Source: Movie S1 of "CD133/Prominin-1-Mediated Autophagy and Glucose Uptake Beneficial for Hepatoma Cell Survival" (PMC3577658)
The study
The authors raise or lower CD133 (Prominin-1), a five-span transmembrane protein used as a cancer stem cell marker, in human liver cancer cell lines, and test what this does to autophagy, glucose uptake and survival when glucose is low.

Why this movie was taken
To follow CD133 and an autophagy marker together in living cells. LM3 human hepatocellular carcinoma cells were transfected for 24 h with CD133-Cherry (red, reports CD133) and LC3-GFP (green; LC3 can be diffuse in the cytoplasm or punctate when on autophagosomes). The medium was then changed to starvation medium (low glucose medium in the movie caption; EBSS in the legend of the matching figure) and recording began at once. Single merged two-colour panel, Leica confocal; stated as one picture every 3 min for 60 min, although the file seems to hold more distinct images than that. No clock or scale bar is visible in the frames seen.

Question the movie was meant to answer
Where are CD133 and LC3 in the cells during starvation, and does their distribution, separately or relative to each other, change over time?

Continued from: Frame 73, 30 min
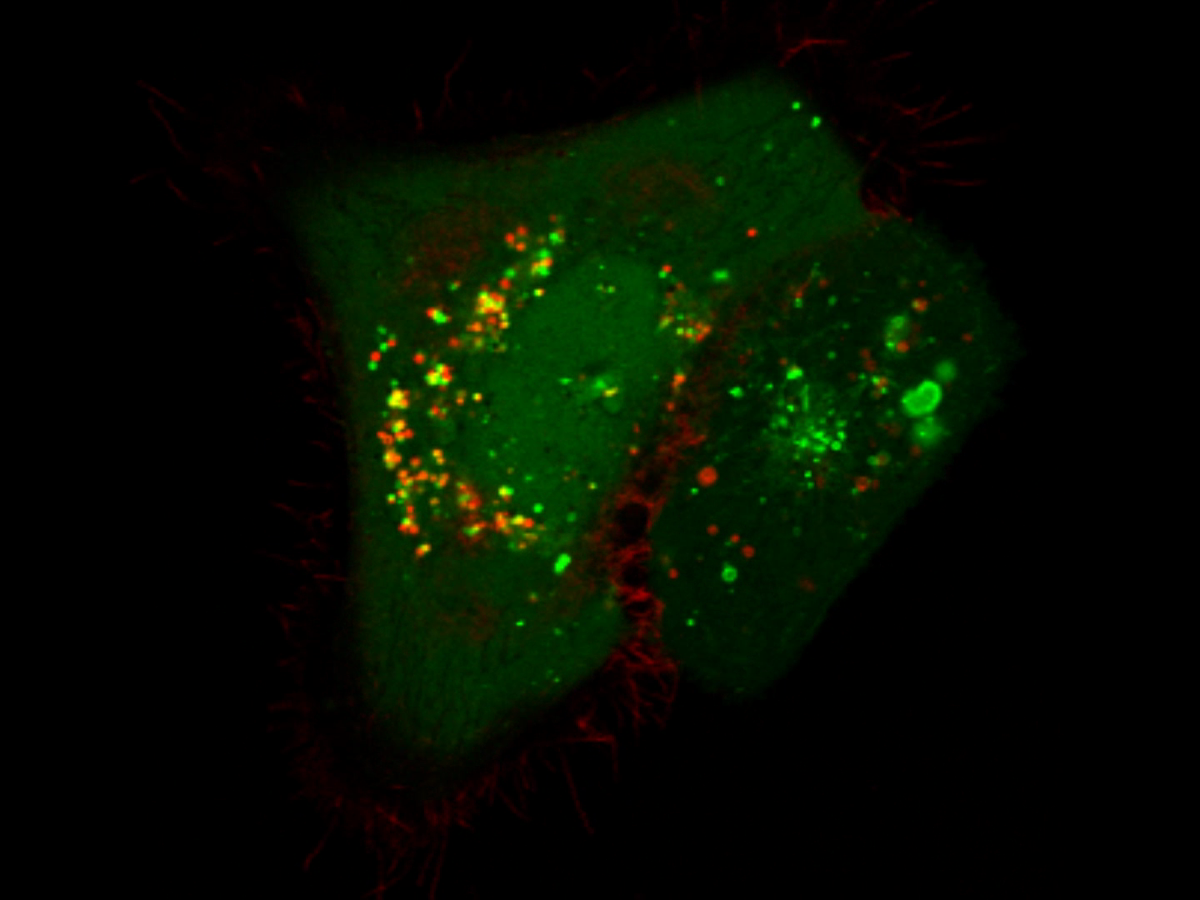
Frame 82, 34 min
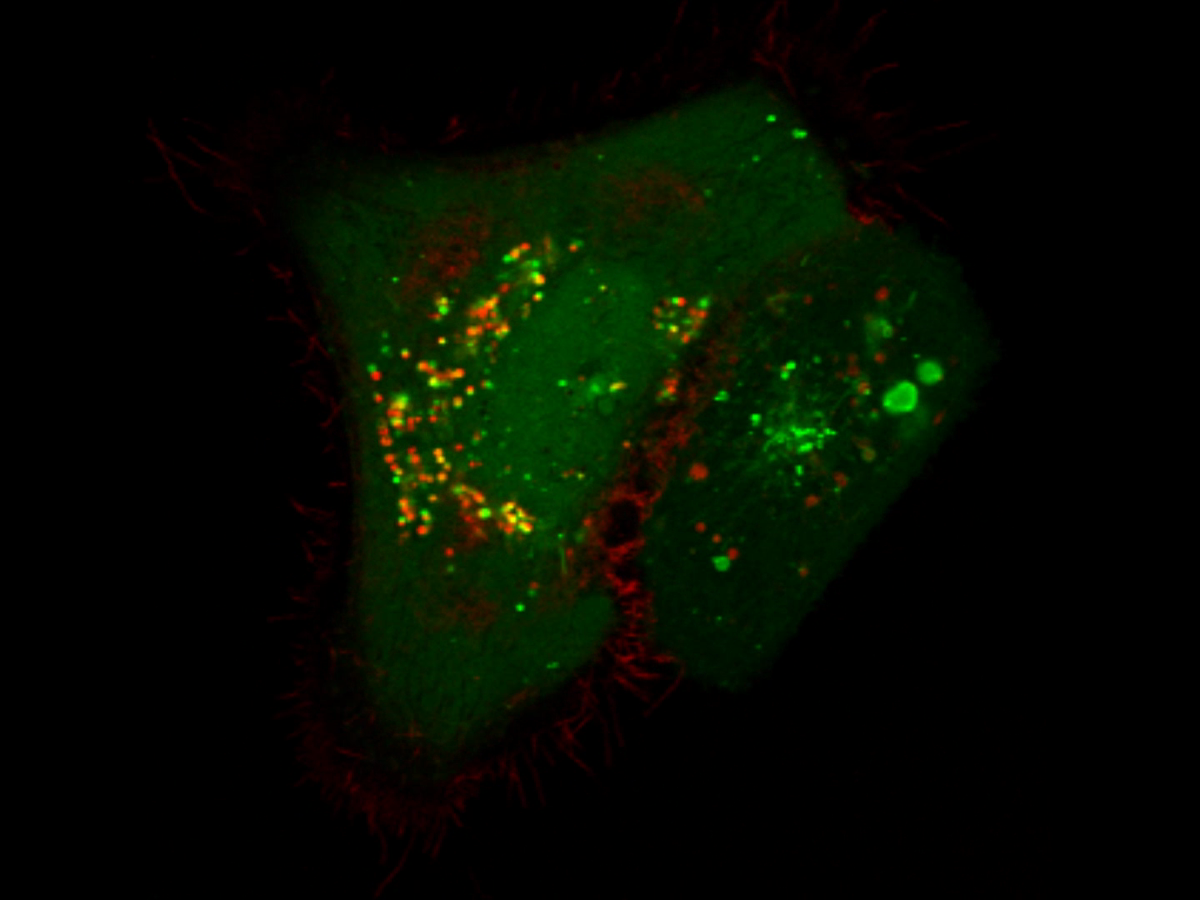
The neighbour's LC3 compartment turns tubular again: many of the round puncta around its centre give way to short, bright rods, with faint, curved threads reaching beyond them. The breakup inferred at 26 to 30 min was therefore not a one-way end point. LC3 membranes probably extend and fragment repeatedly along microtubules, although a focus change could re-expose tubules that never broke. These rods still carry little visible CD133. A ring-like LC3 vesicle elsewhere in this cell now looks filled and touches a CD133 vesicle, a contact that need not mean fusion.

In the larger cell, the loose group facing the neighbour packs into a compact cluster, but LC3 and CD133 remain largely as interleaved spots, suggesting shared transport more than shared membrane. Thin, straight LC3 threads appear near its lower nuclear rim, close to the contact, so LC3 tubules are probably not unique to the neighbour. On the opposite flank, several knots loosen into smaller spots, while the lower cluster gains overlap. The upper cell corner and neighbour's outer edge draw inward slightly, while CD133 still lines the larger cell's protrusions and the contact.

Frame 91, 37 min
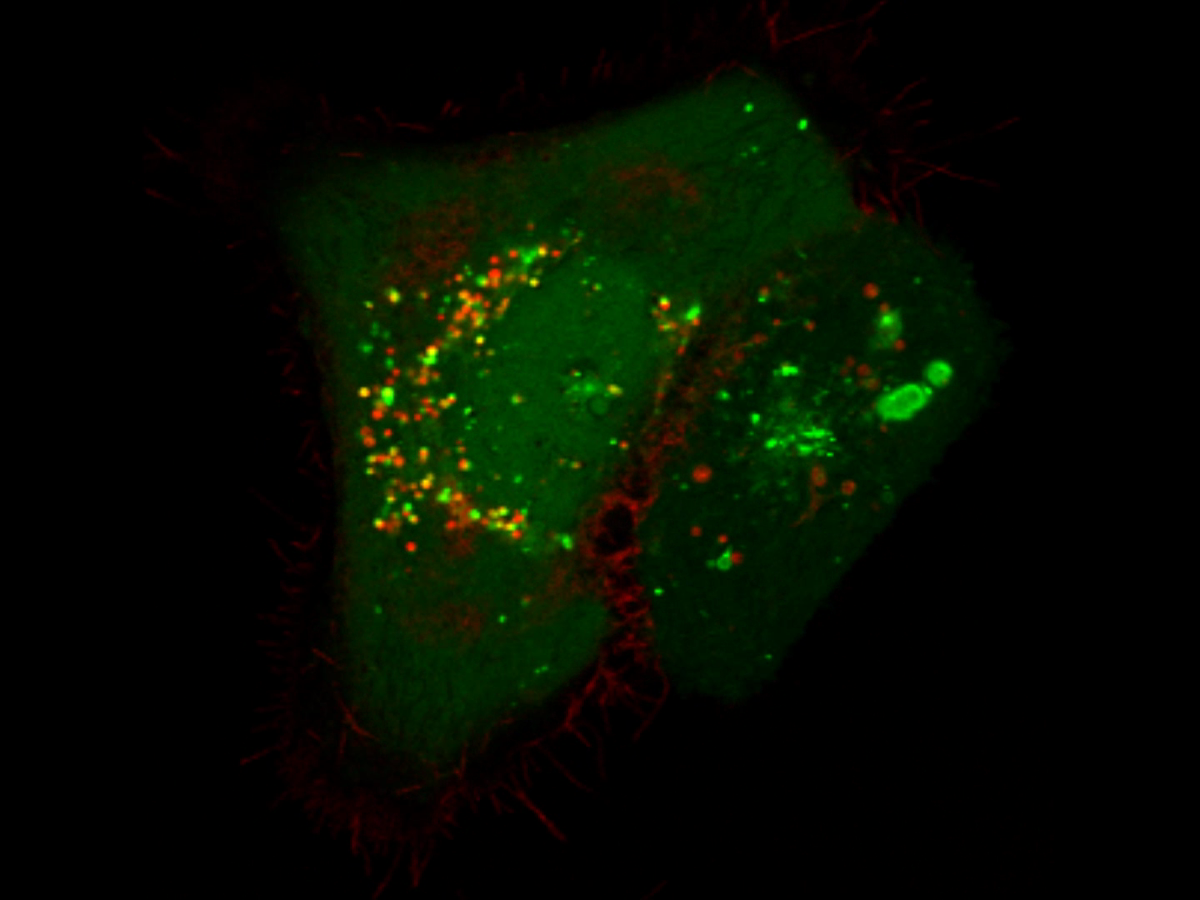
The larger cell disperses its LC3 and CD133 vesicles into more evenly spread single spots along its outer nuclear flank. Its compact contact-facing cluster shrinks to a few spots, and the lower knot opens into a short chain, so grouping is again transient. Many spots still carry both markers beside single-labelled ones. Vesicles probably keep being moved and sorted along microtubules, with no steady drive toward complete mixing.

In the neighbour, a CD133 vesicle beside the LC3 centre sends out a branched tail with little visible LC3, much as CD133 tubules did at 22 min. This is probably an endosomal tubule, and its return would fit CD133 being sorted by a route separate from the LC3 rods, still present around their centre. The LC3 vesicle touching CD133 looks ring-like again and remains distinct, arguing against full fusion. The large LC3 body becomes a long, two-lobed, rimmed compartment, through reshaping, fusion or a different slice.

Both cells' outer edges now lie further out, so the slight inward draw at 34 min was not sustained retraction; spreading or a lower plane could explain this. CD133 still lines the larger cell's protrusions and the contact.

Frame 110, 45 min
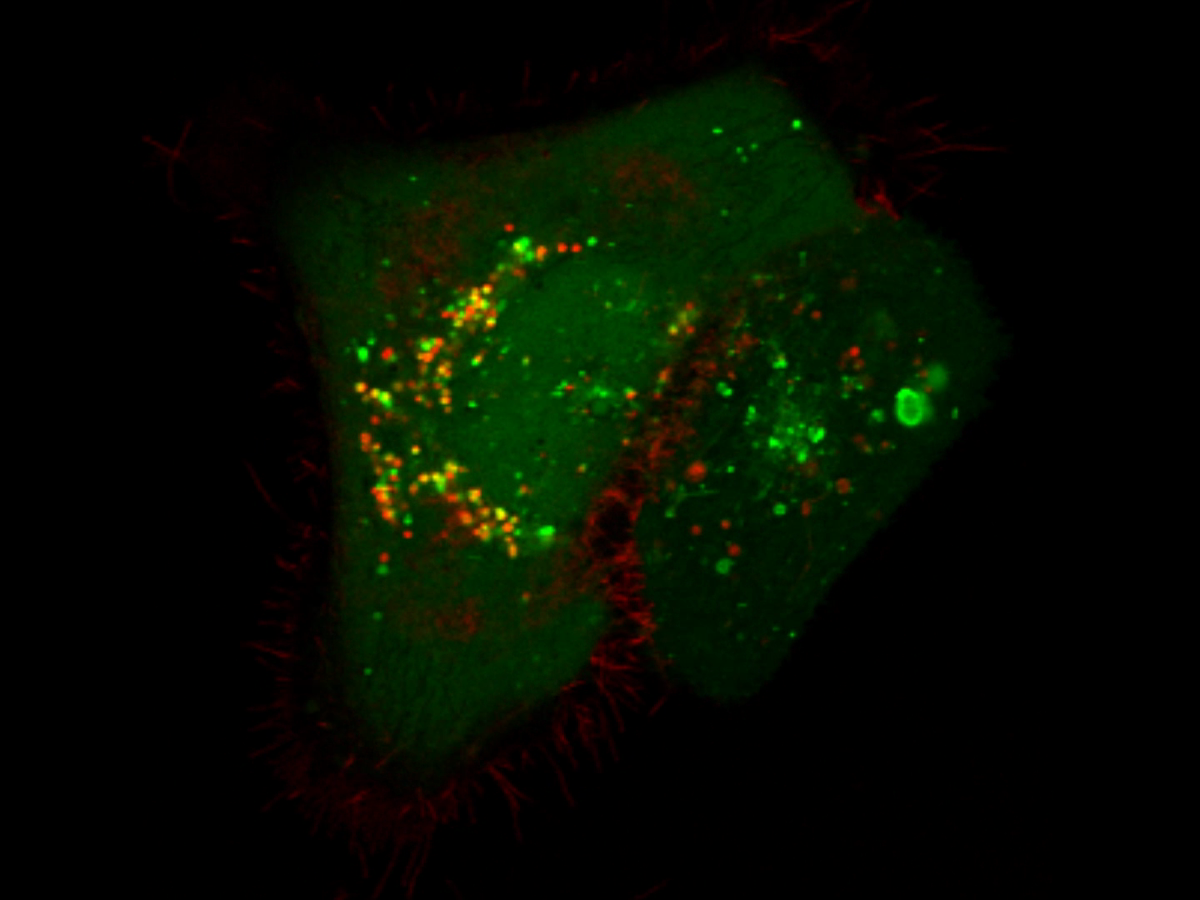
The neighbour extends tubules of both markers. By 41 min LC3 rods lengthen into long, fine threads running from the central cluster toward the cell's edges, and the branched CD133 tail of 37 min becomes one long, curved CD133 thread running beside an LC3 thread without merging into it. By 45 min most LC3 threads have given way to round or ring-like puncta, with one short branched piece near the cell contact, whereas the CD133 thread is thinner but still drawn out from its vesicle. CD133 tubules thus outlast a sampling step, and LC3 and CD133 membranes follow similar tracks, probably microtubules, as separate carriers. Different LC3 threads at each sampling favour continual pulling and breakup over a single event, although focus still limits this.

The LC3 ring and the CD133 vesicle it touched are clearly apart at 41 min and lie close but separate at 45 min, so their contact ended without visible merging. The large LC3 compartment goes from two lobes to one rounded, rimmed vacuole, by reshaping or slicing.

The larger cell regroups its LC3 and CD133 vesicles into knots along the outer nuclear flank, many double-labelled, while its contact-facing cluster stays small. More small LC3 puncta and short rods overlie the nucleus, probably in cytoplasm above or below it. CD133 remains on its protrusions.

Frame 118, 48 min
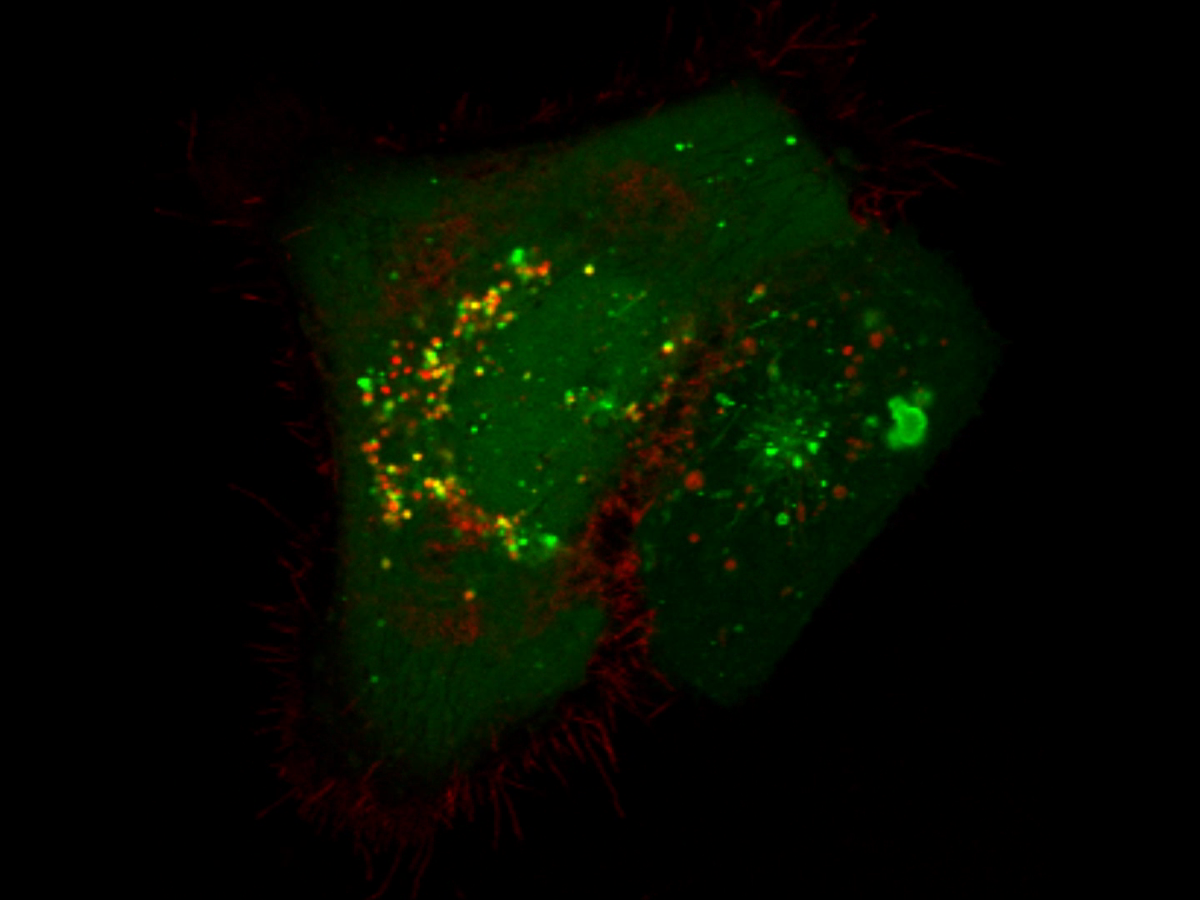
The neighbour again carries LC3 tubules: the round and ring-like puncta around its centre give way to a star of short rods, with fine, straight threads reaching toward the cell contact. The images are too far apart to say whether these are new extensions or part of a continuous turnover, and the clearer CD133 fringe suggests that a slightly lower plane may have exposed existing tubules. The rods still carry little CD133, while several thin CD133 threads now run outward below the same centre, so the separate CD133 tubules persist as well. The large LC3 vacuole changes from a rimmed sphere to an irregular, more filled, lobed body, probably a soft, deformable compartment or another slice through it.

The larger cell shows a thin, straight LC3 thread over its nucleus, like those near its lower rim at 34 min. Along the outer nuclear flank, some knots loosen and more CD133-only vesicles stand apart, while others remain double-labelled. The lower chain thins, exposing the mesh-like CD133 patch beneath. Mixing therefore remains partial and changeable, and CD133 persists on the larger cell's protrusions and the contact.

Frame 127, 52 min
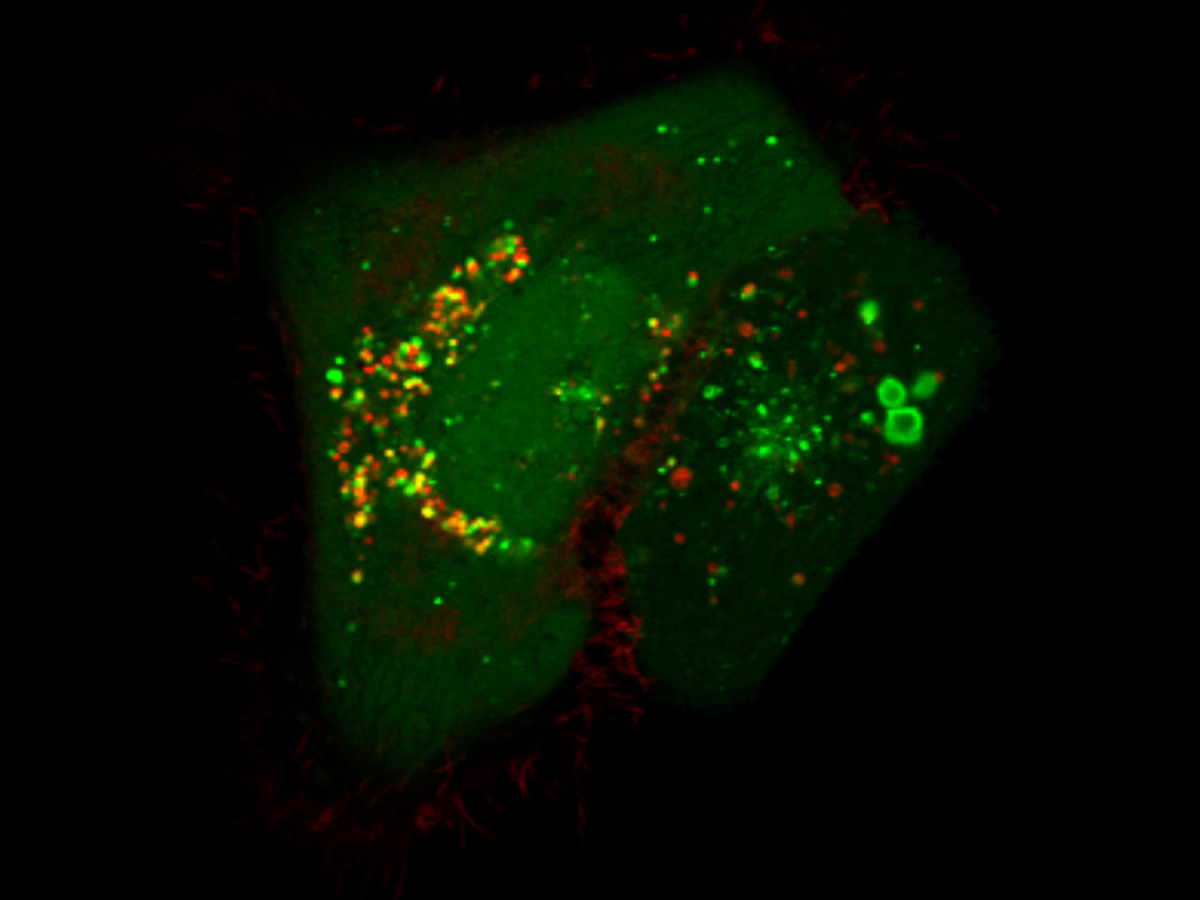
The larger cell packs its LC3 and CD133 vesicles more densely along its outer nuclear flank. The sparse lower chain becomes a continuous arc of mostly double-labelled puncta, and two or three upper knots form rosettes in which LC3 and CD133 spots surround a darker centre. These may be vesicles docked around a larger, unlabelled organelle, although chance packing could look the same. Meanwhile several LC3 puncta without CD133 occupy the arm that reaches over the neighbour, so LC3 has returned to the outer cytoplasm more than CD133 has. The straight LC3 thread over the nucleus is no longer clear, but a double-labelled vesicle there now bears a short tail.

In the neighbour, the irregular LC3 body resolves into separate, smooth vacuoles, two of them sharply rimmed, strengthening the case for membrane-bound compartments over aggregates. They may have separated or simply been sliced higher. CD133 spots touch this group without coating its rims. The star of LC3 rods gives way to puncta and short pieces, again suggesting breakup.

A higher plane is likely, because the CD133 fringe fades as the nucleus sharpens. The mesh-like CD133 patches fade with it, as at earlier steps, favouring grazed plasma membrane over Golgi and making loss of surface CD133 unproven.

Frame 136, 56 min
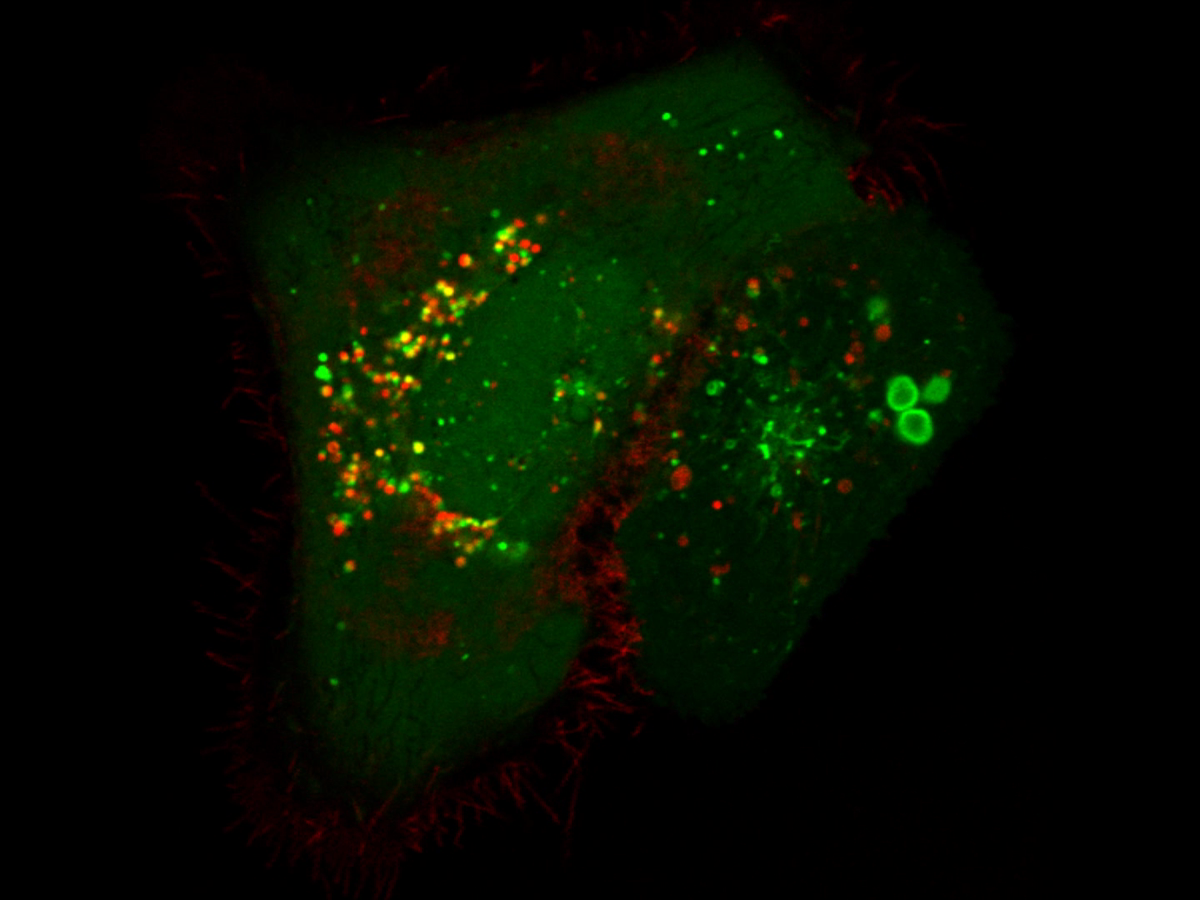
The larger cell loosens its vesicle clusters again: the rosettes open into scattered spots and the continuous lower arc thins to a short, irregular row. The dark-centred rosettes therefore did not persist, weakening the idea of stable docking around a larger organelle. Solid CD133-dominant vesicles stand out among them, but their share of all vesicles is almost unchanged from 52 min, so the step gives little sign of GFP being quenched in acidifying autolysosomes. About a third of the vesicles still carry both markers.

The neighbour again has fine, branched LC3 tubules around its centre instead of mainly puncta, consistent with another extension. They still carry little CD133, while faint CD133 threads run out beside them. Its three large LC3 vacuoles stay distinct: the two bigger ones keep their rims, the angular one becoming round, and the smallest looks filled, which supports separate, deformable compartments.

A lower plane probably contributes: the CD133 fringe and mesh-like CD133 patches strengthen together, and the dark, probably mitochondrial streaks become clearer, as the cell outlines widen. That joint return supports plasma membrane as the patches' source and shows surface CD133 was not lost at 52 min.

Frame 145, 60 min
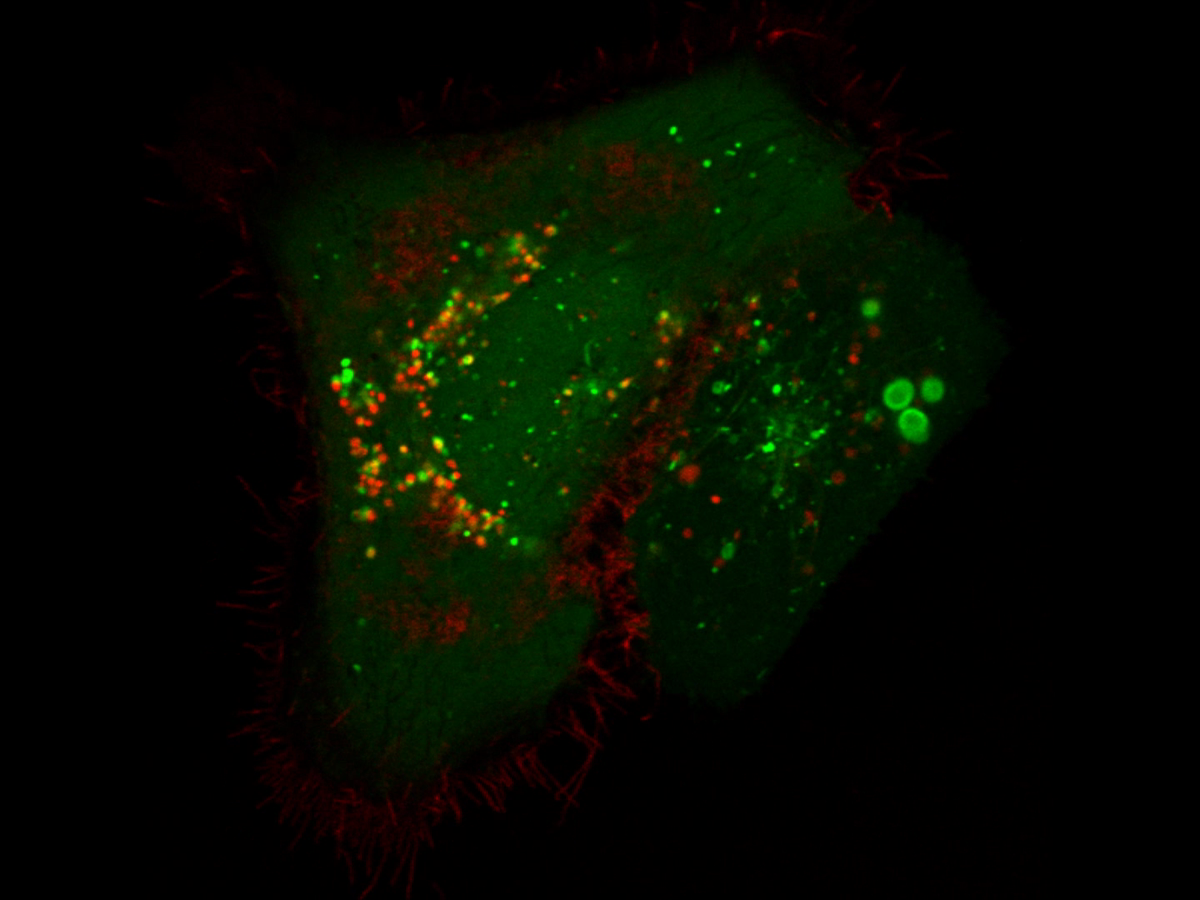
The larger cell probably contracts slightly, its outline enclosing about 8% less area: its outer edge and upper corner draw inward while the CD133-lined fringe stays outside and looks denser. A lower plane could brighten this fringe and the mesh-like CD133 patches, but should widen the cell rather than narrow it, so some strands are likely retraction fibres. Its LC3 and CD133 vesicles move into a tighter band along the nuclear rim, where the double-labelled share falls from about a third to a quarter and more spots are CD133-dominant. GFP quenching in acidifying autolysosomes could do this, but CD133-dominant vesicles were at least as common at 0 min and similar at 22 min, so focus or sorting is as likely and no one-way acidification follows. A bright LC3 pair near the outer edge persists, touching CD133 without visibly merging.

The neighbour's branched LC3 tubules become shorter pieces with faint straight threads, still mostly without CD133, and long, thin CD133 threads run separately nearby. Its three large LC3 vacuoles remain separate, with two rims still visible but more filled, probably sliced nearer a surface.

After an hour, CD133 still occupies surface and vesicle pools in the larger cell, and vesicles and tubules in the neighbour. Its association with LC3 is strong but partial in the larger cell and sparse in the neighbour; without a fed control, starvation's role remains unproven.

